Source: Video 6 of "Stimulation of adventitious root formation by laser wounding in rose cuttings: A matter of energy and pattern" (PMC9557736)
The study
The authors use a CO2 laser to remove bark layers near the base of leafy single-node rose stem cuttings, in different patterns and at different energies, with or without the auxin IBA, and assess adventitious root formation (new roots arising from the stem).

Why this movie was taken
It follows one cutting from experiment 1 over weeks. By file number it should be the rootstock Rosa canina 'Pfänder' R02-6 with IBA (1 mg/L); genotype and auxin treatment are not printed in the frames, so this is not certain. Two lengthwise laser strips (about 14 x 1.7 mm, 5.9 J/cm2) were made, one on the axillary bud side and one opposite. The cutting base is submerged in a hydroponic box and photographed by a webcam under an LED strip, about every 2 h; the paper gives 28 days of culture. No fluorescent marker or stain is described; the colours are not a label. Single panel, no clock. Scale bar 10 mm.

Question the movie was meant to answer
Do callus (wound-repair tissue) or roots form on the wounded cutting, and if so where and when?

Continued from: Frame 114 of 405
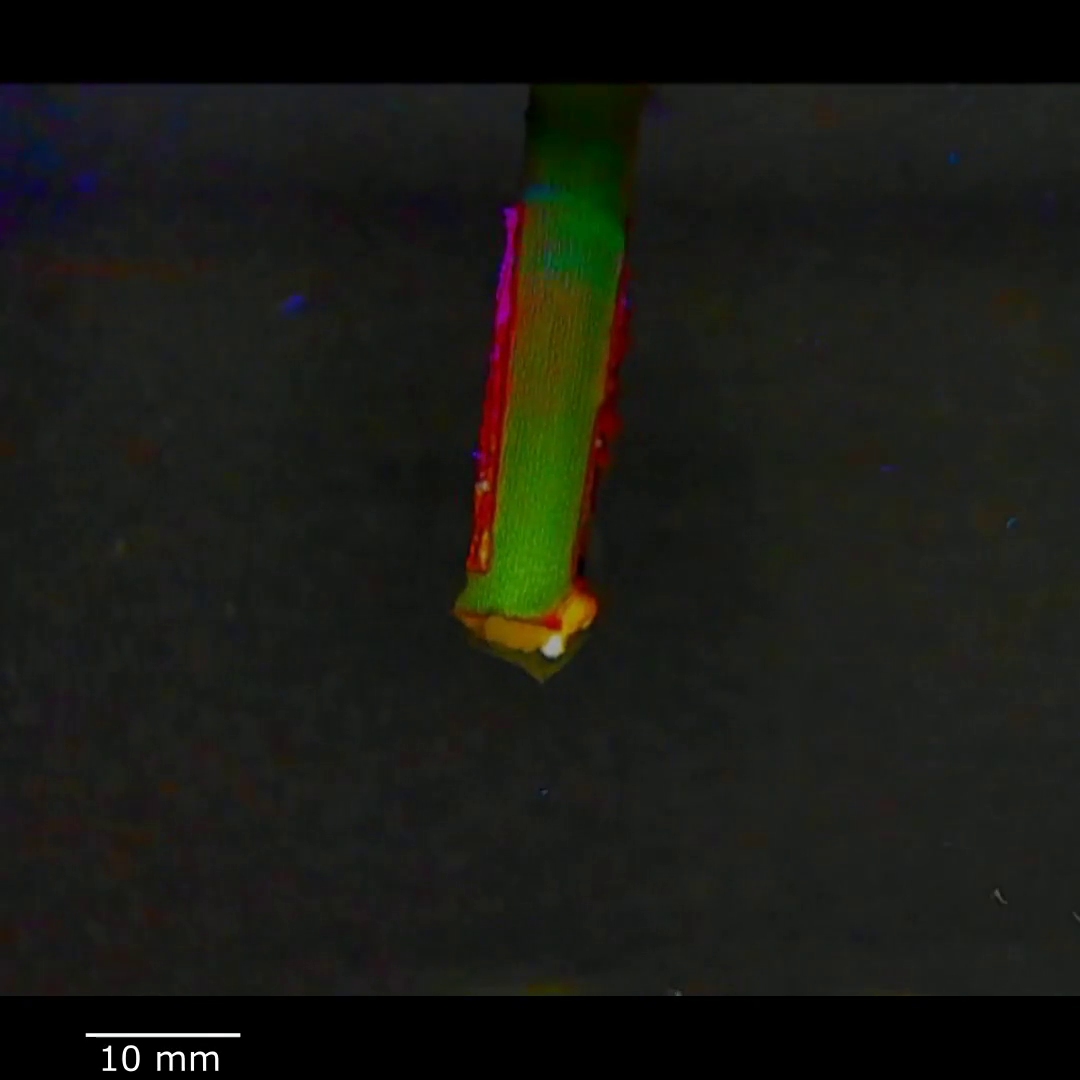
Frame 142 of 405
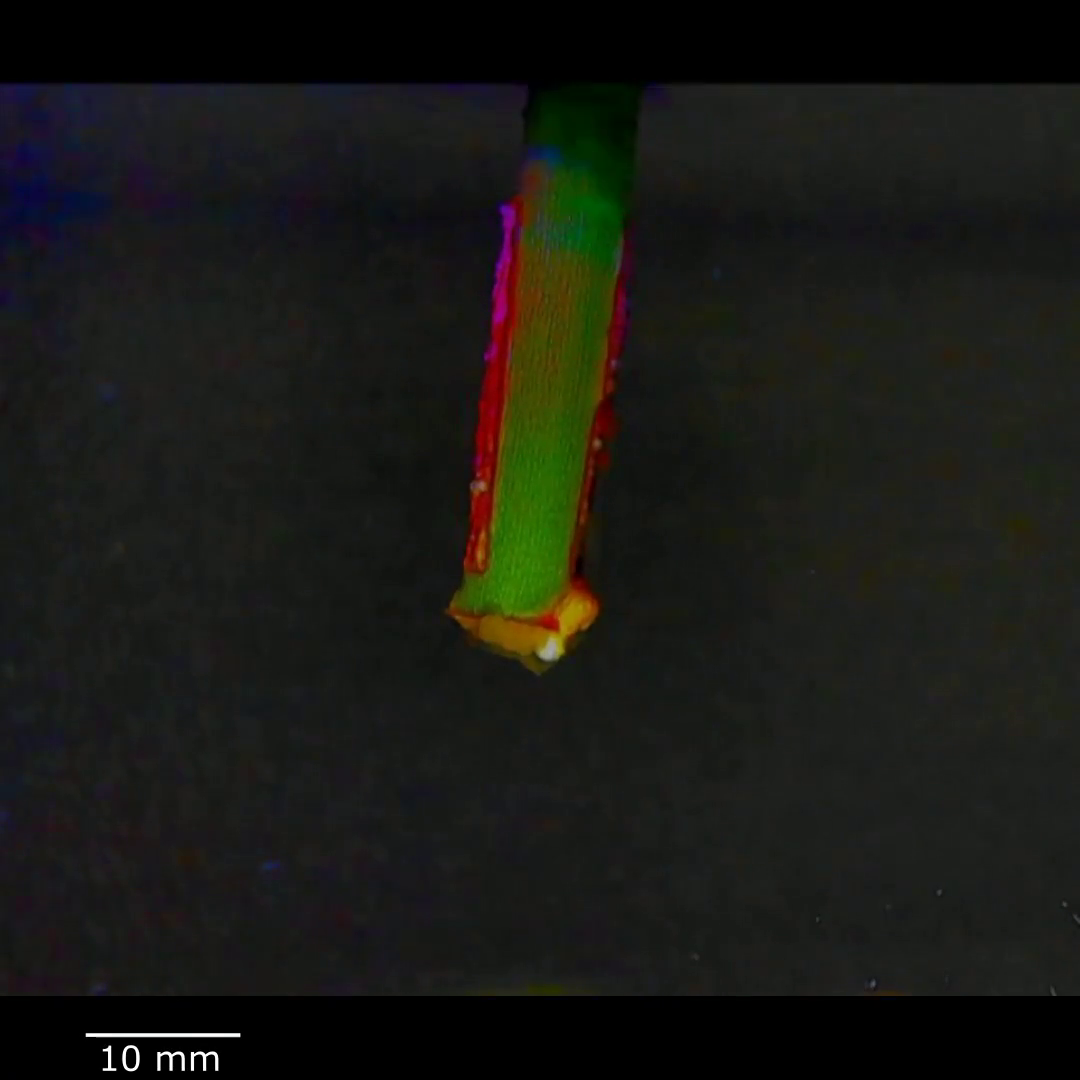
The cutting is still adding wound tissue slowly at its base, with no root emerging over a little more than a day by photograph count. The basal callus gains about 0.6 mm in total width, most of it on the side away from the very pale lobe, and the bark just above it keeps flaring outward. That gradual widening fits modest division and enlargement of cells near the cambium, pushing tissue out around the cut. The very pale lobe still does not lengthen, so it is not behaving like a root tip.

Repair tissue is also becoming visible along the lasered flanks. Several new pale points appear in a row at the foot of the dull ridge and stay in place, and the upper part of the opposite strip thickens by a few tenths of a millimetre. Both fit young callus at the wound margin, though the points are still very small. The veil below the cut shrinks by a few tenths of a millimetre, again opposite to root growth.

The toned boundary in the upper bark jumps up and down by a few millimetres between photographs while the view stays fixed, supporting an optical or water-level cause. The bark shows no spreading decay.

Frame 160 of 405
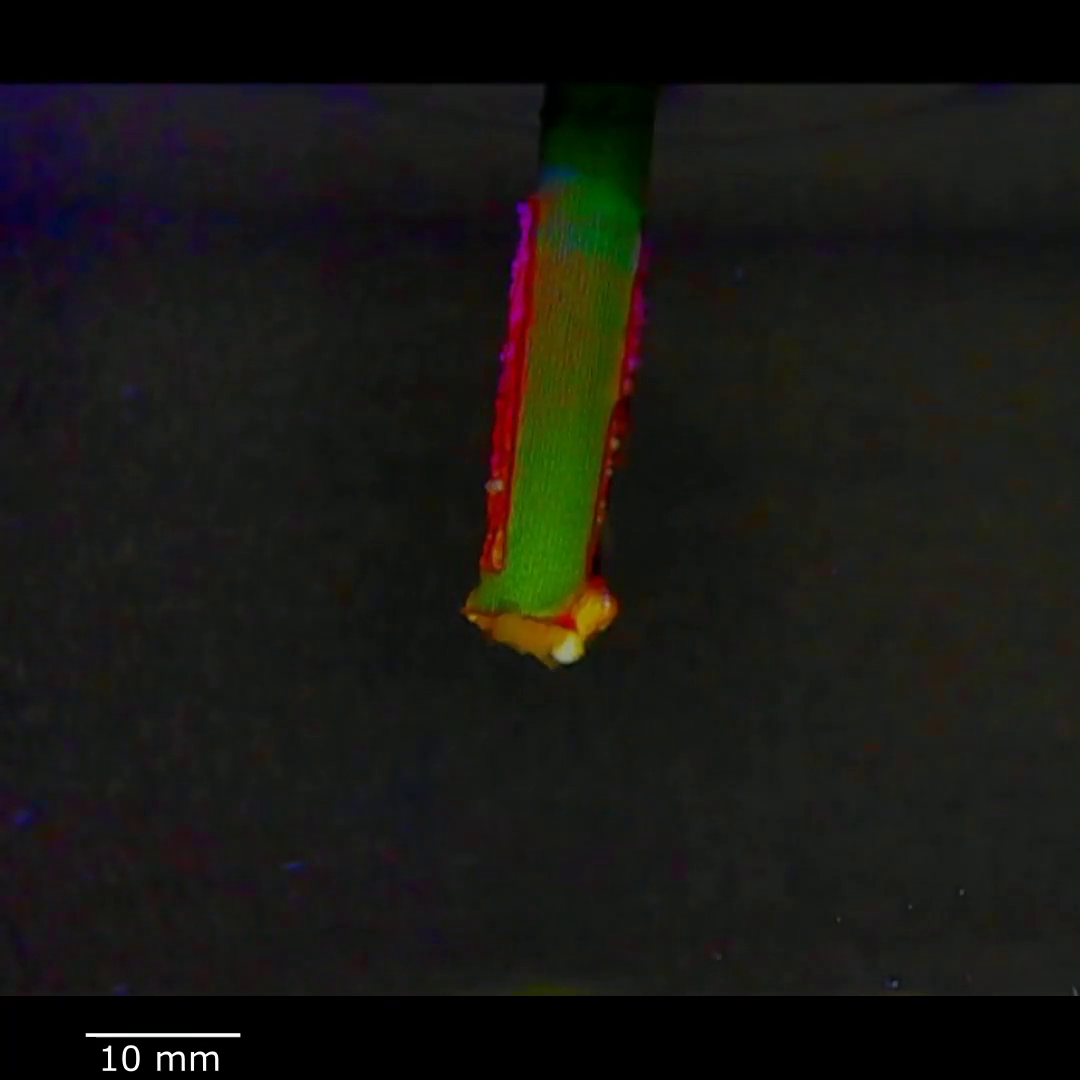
The cutting is still in slow wound repair, but the very pale lobe on its basal callus is beginning to round out. Over a little less than a day by photograph count, the lobe gains a few tenths of a millimetre and becomes a smoother knob, while the callus around it hardly widens. Local division and water-driven cell enlargement could explain this; a root tip pushing through callus remains possible, so I would now leave that option open. A root should next elongate into a cylinder, whereas callus should stay lumpy.

The veil contracts slightly further, leaving the lobe closer to the lowest point, so part of its prominence may be exposure. A faint pale fleck appears on the neighbouring callus lobe in the second half of the interval.

The pale points along the lower part of the ridged strip now stand out more, and small rounded swellings show higher up as the dull ridge thins. They are probably new callus at the laser margin. The opposite strip's edge is slightly more uneven, and the intervening bark stays unchanged, without spreading decay.

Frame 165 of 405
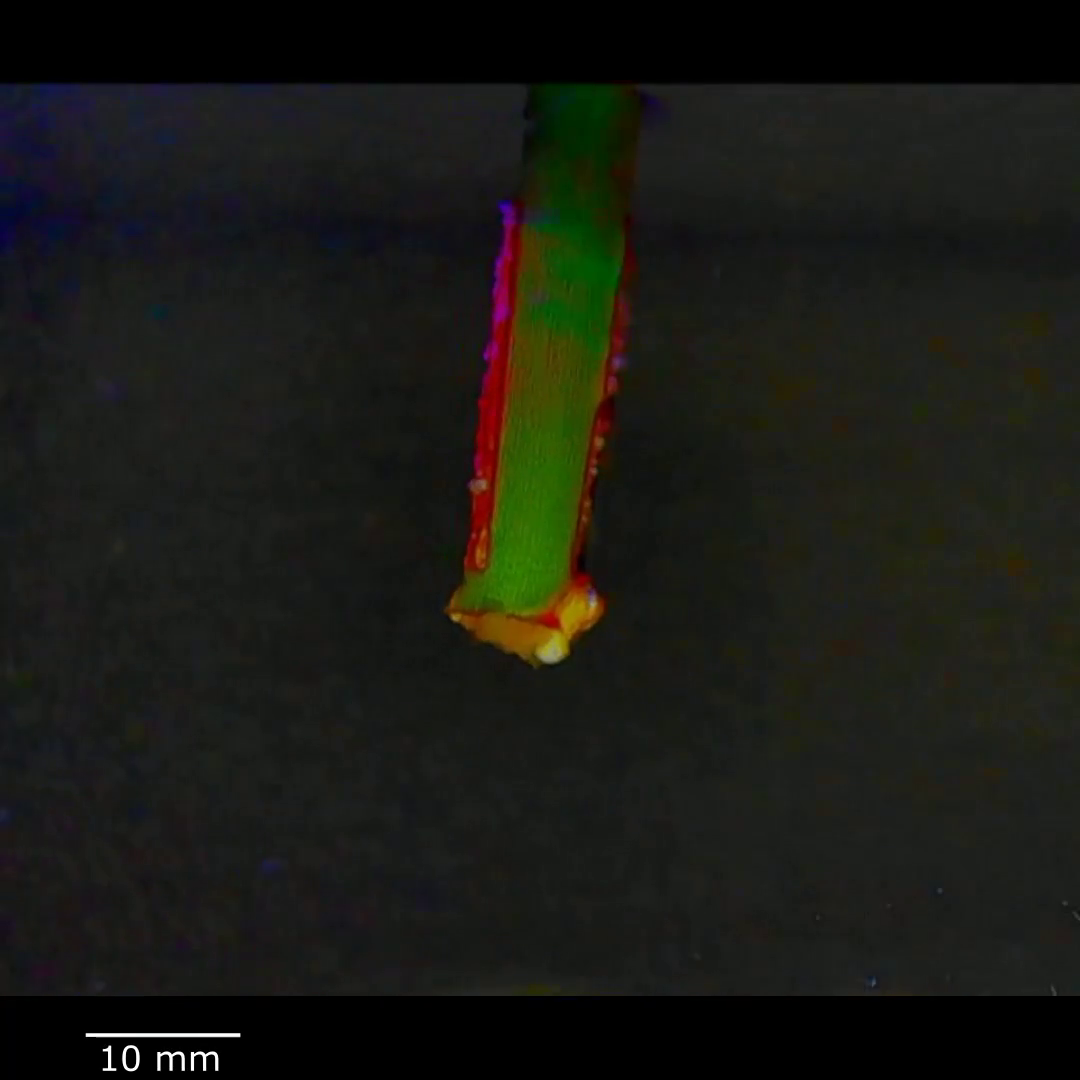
The cutting is still in slow wound repair, with no root emerging over roughly six hours by photograph count. The very pale lobe on the basal callus keeps its rounded form and its reach below the stem, so the earlier swelling has not yet become tip-driven elongation. This leaves callus and an early root both possible; a stalled lobe fits callus better, but six hours is short for a root just breaking out.

The small pale fleck on the neighbouring callus lobe persists and looks clearer after the camera view shifts. It was already faintly there before that shift, so new tissue is more likely than a surface glint. The pale points along the ridged laser strip stay in place and are at most slightly clearer, which is compatible with small callus outgrowths.

The toned boundary in the upper bark descends about 3 mm, mostly when the view shifts, again pointing to optics and not pigment loss. The bark stays intact.

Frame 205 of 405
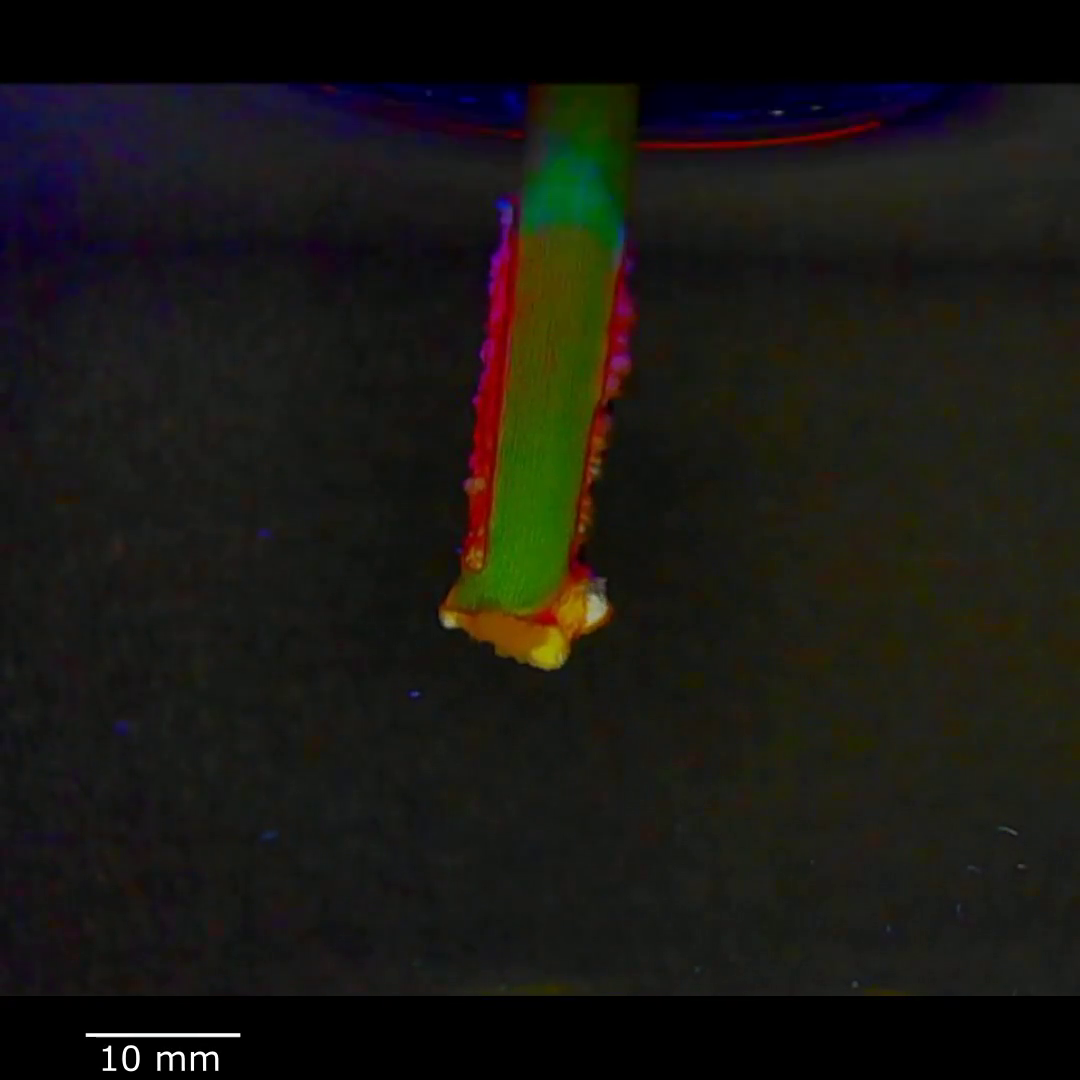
The cutting is now clearly making callus along the laser wounds as well as at its base, with still no root elongating. Over nearly two days by photograph count, rounded nodules swell gradually along both strips. The clearest lie on the upper half of the strip on the ridged callus lobe's side, where the old dull ridge has given way to a beaded edge about half a millimetre thicker than before. This gradual, multi-site growth supports living callus, probably from surviving cambial or phloem-associated cells; in laser-wounded cuttings of a rose rootstock, callus and new phloem and xylem were found in such wounds by sectioning (PMC11682910).

The basal callus widens by nearly 1 mm in total. Its earlier pale lobe stays the same length and turns yellower, which favours maturing callus over a root tip. The fleck on the neighbouring lobe grows steadily into a very pale knob; young, loosely packed callus fits, though an emerging root tip remains possible. A smaller pale spot enlarges at the opposite callus corner. The bark between the strips remains intact.

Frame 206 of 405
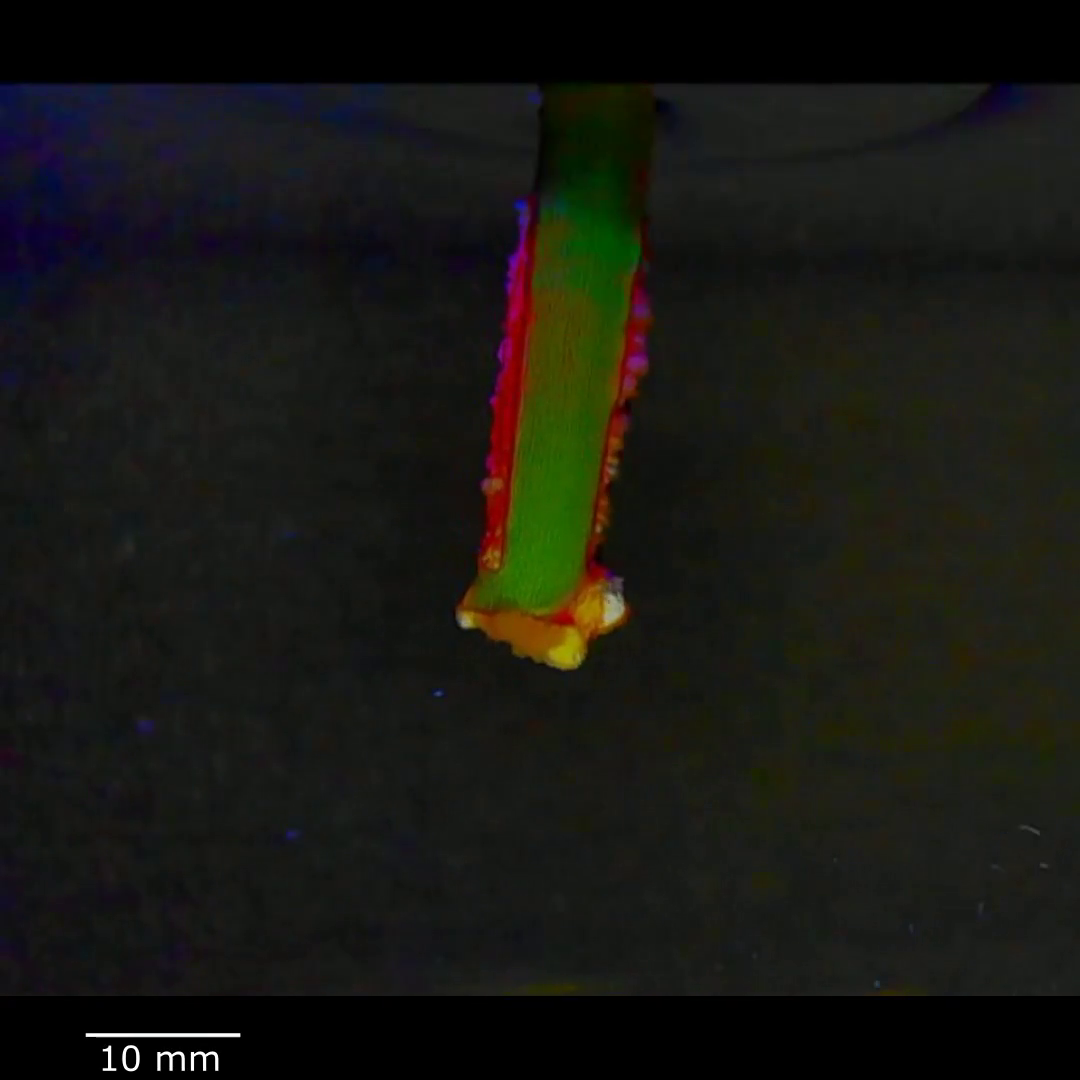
The cutting shows no new growth over this single step, about two hours by frame number. The basal callus keeps its outline, the nodules along both laser strips keep their size and spacing, and no root emerges. Callus cells may still be dividing, but too little to see in this time.

The cutting and the background specks shift together by a little over 1 mm while the lighting near the water surface changes, so this is mainly a change of view. The nodules and the very pale knob look the same despite it, which strengthens the reading of solid tissue over surface glints. It does not tell us whether the knob is young callus or a root tip.

The upper bark darkens and its toned boundary blurs and drops by about 4 mm. Chloroplast pigment in living bark would not redistribute this way in one step, so lighting or water level is the likely cause.

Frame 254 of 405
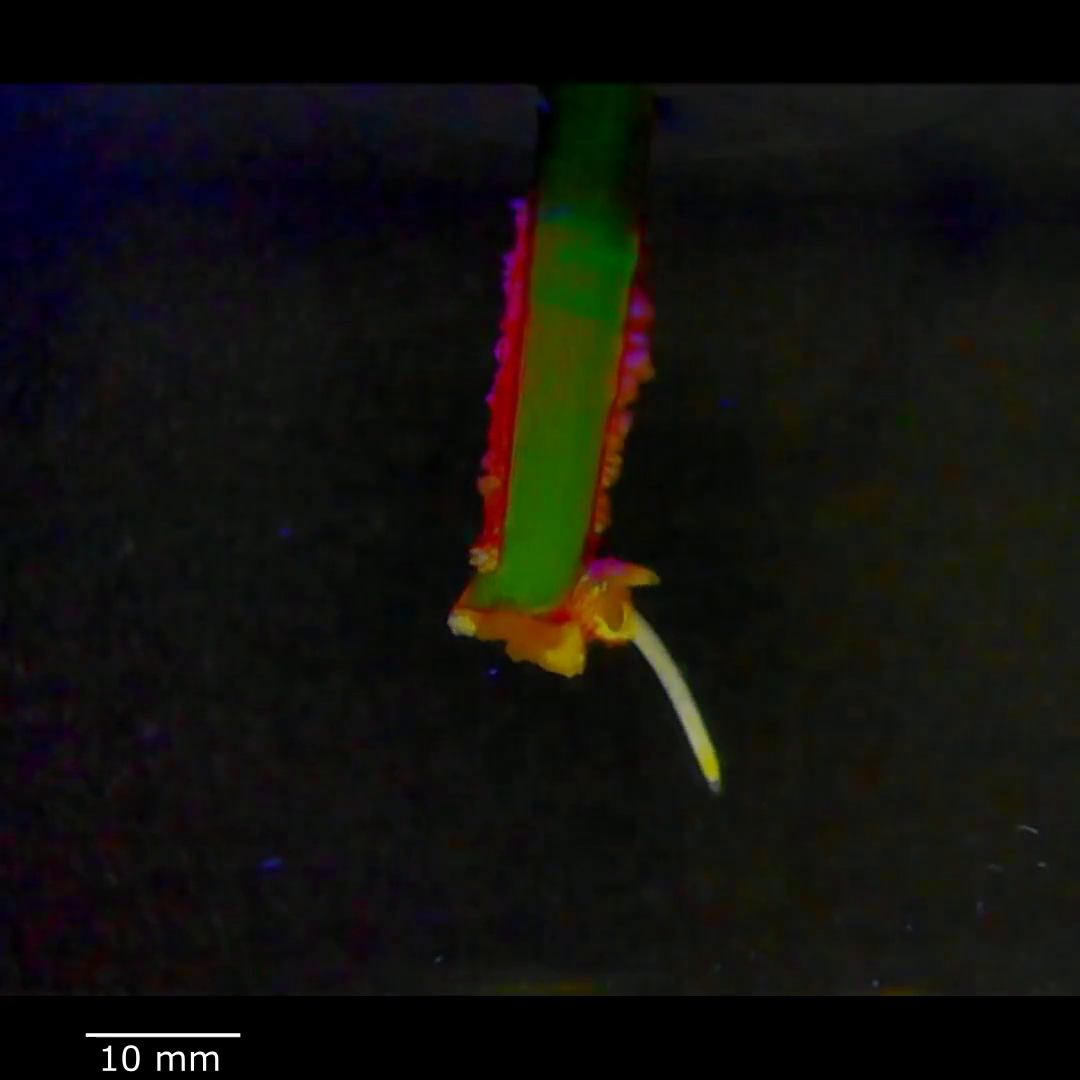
The cutting has now made its first unmistakable adventitious root, completing the move from wound repair to an organised organ. Over a little more than two days by photograph count, the callus lobe just below one laser strip first stays lumpy. A tapered tip then breaks through its outer edge, beside the very pale knob, a little before the middle of the interval. I had favoured young callus for that knob; it now more likely marked or covered an emerging primordium.

Once out, the root speeds up as it lengthens to about 12 mm: its tip first gains about 0.4 mm per photograph, near 5 mm per day, and by the end about 1.1 mm, near 13 mm per day, while keeping an even width. That fits a tip meristem and elongation zone growing to full working size; the denser tip probably holds the meristem under a translucent cap. It leaves obliquely and curves downward, consistent with gravitropism.

A second pointed outgrowth extends late from the same lobe and is probably another root. The strip nodules enlarge by a few tenths of a millimetre, including the lowest one on the opposite flank, and form no roots. This position cannot separate laser from basal-cut effects.

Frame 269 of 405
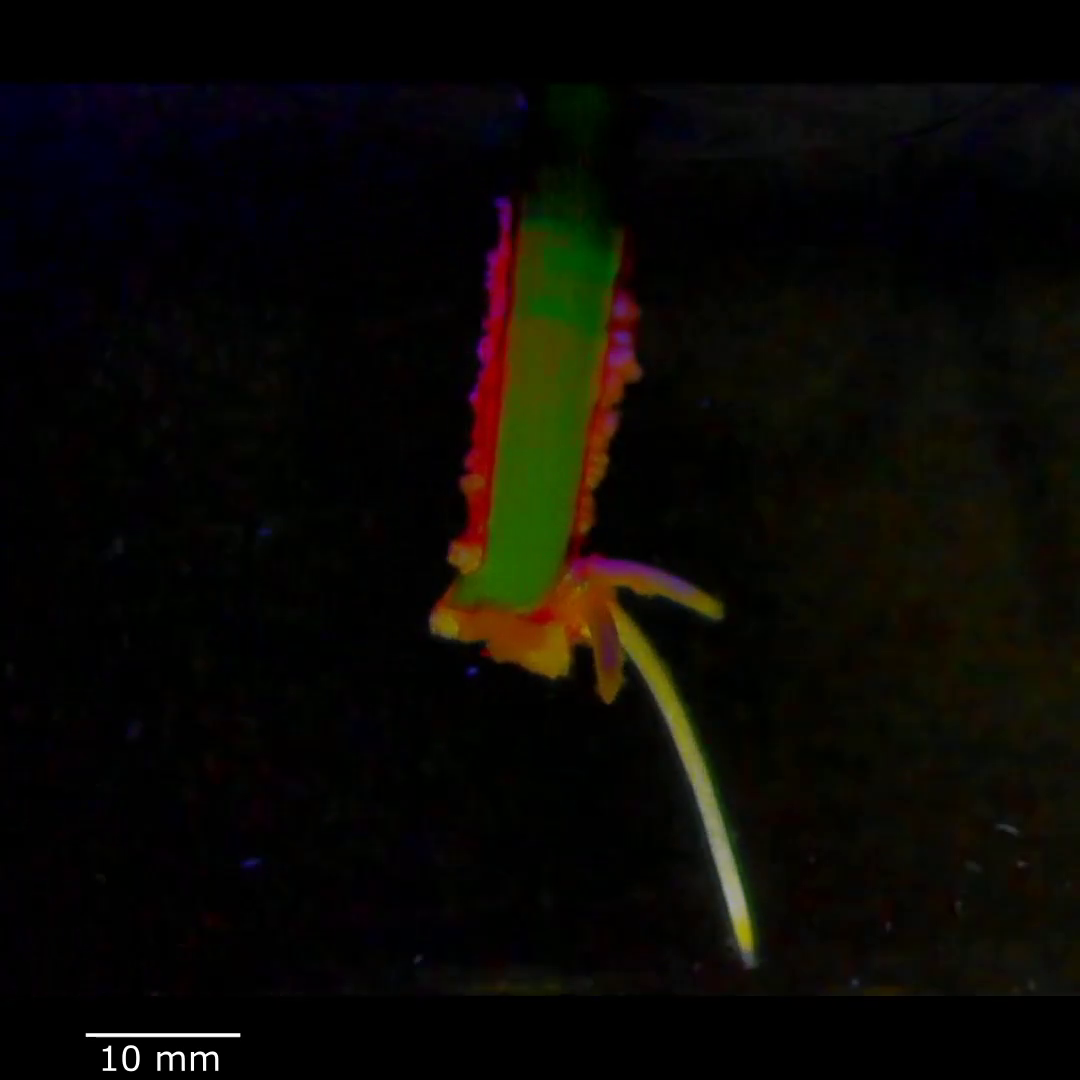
The cutting is now building a small root system: three adventitious roots arise from the one callus lobe below a laser strip. The first root roughly doubles to about 24 mm in roughly eighteen hours by photograph count. Its tip gains about 1.2 mm per photograph, near 14 mm per day, so its earlier acceleration has levelled off; the first step is about twice as large and coincides with a change of camera view, so a photograph may be missing there. Its older part keeps its curve while the denser tip and translucent cap move on, as expected if growth is confined to a zone near the apex.

The earlier second outgrowth is clearly a root: it lengthens from about 4 to 9 mm and arches downward from a nearly horizontal exit, consistent with gravitropism. A third, pointed root emerges early in the interval near the former pale knob and reaches about 6 mm.

Staggered emergence suggests several primordia matured at different times, probably around a shared local auxin and sugar supply. The rest of the basal callus and the strip nodules barely change. Clustering where strip and cut nearly meet still leaves their contributions unresolved.

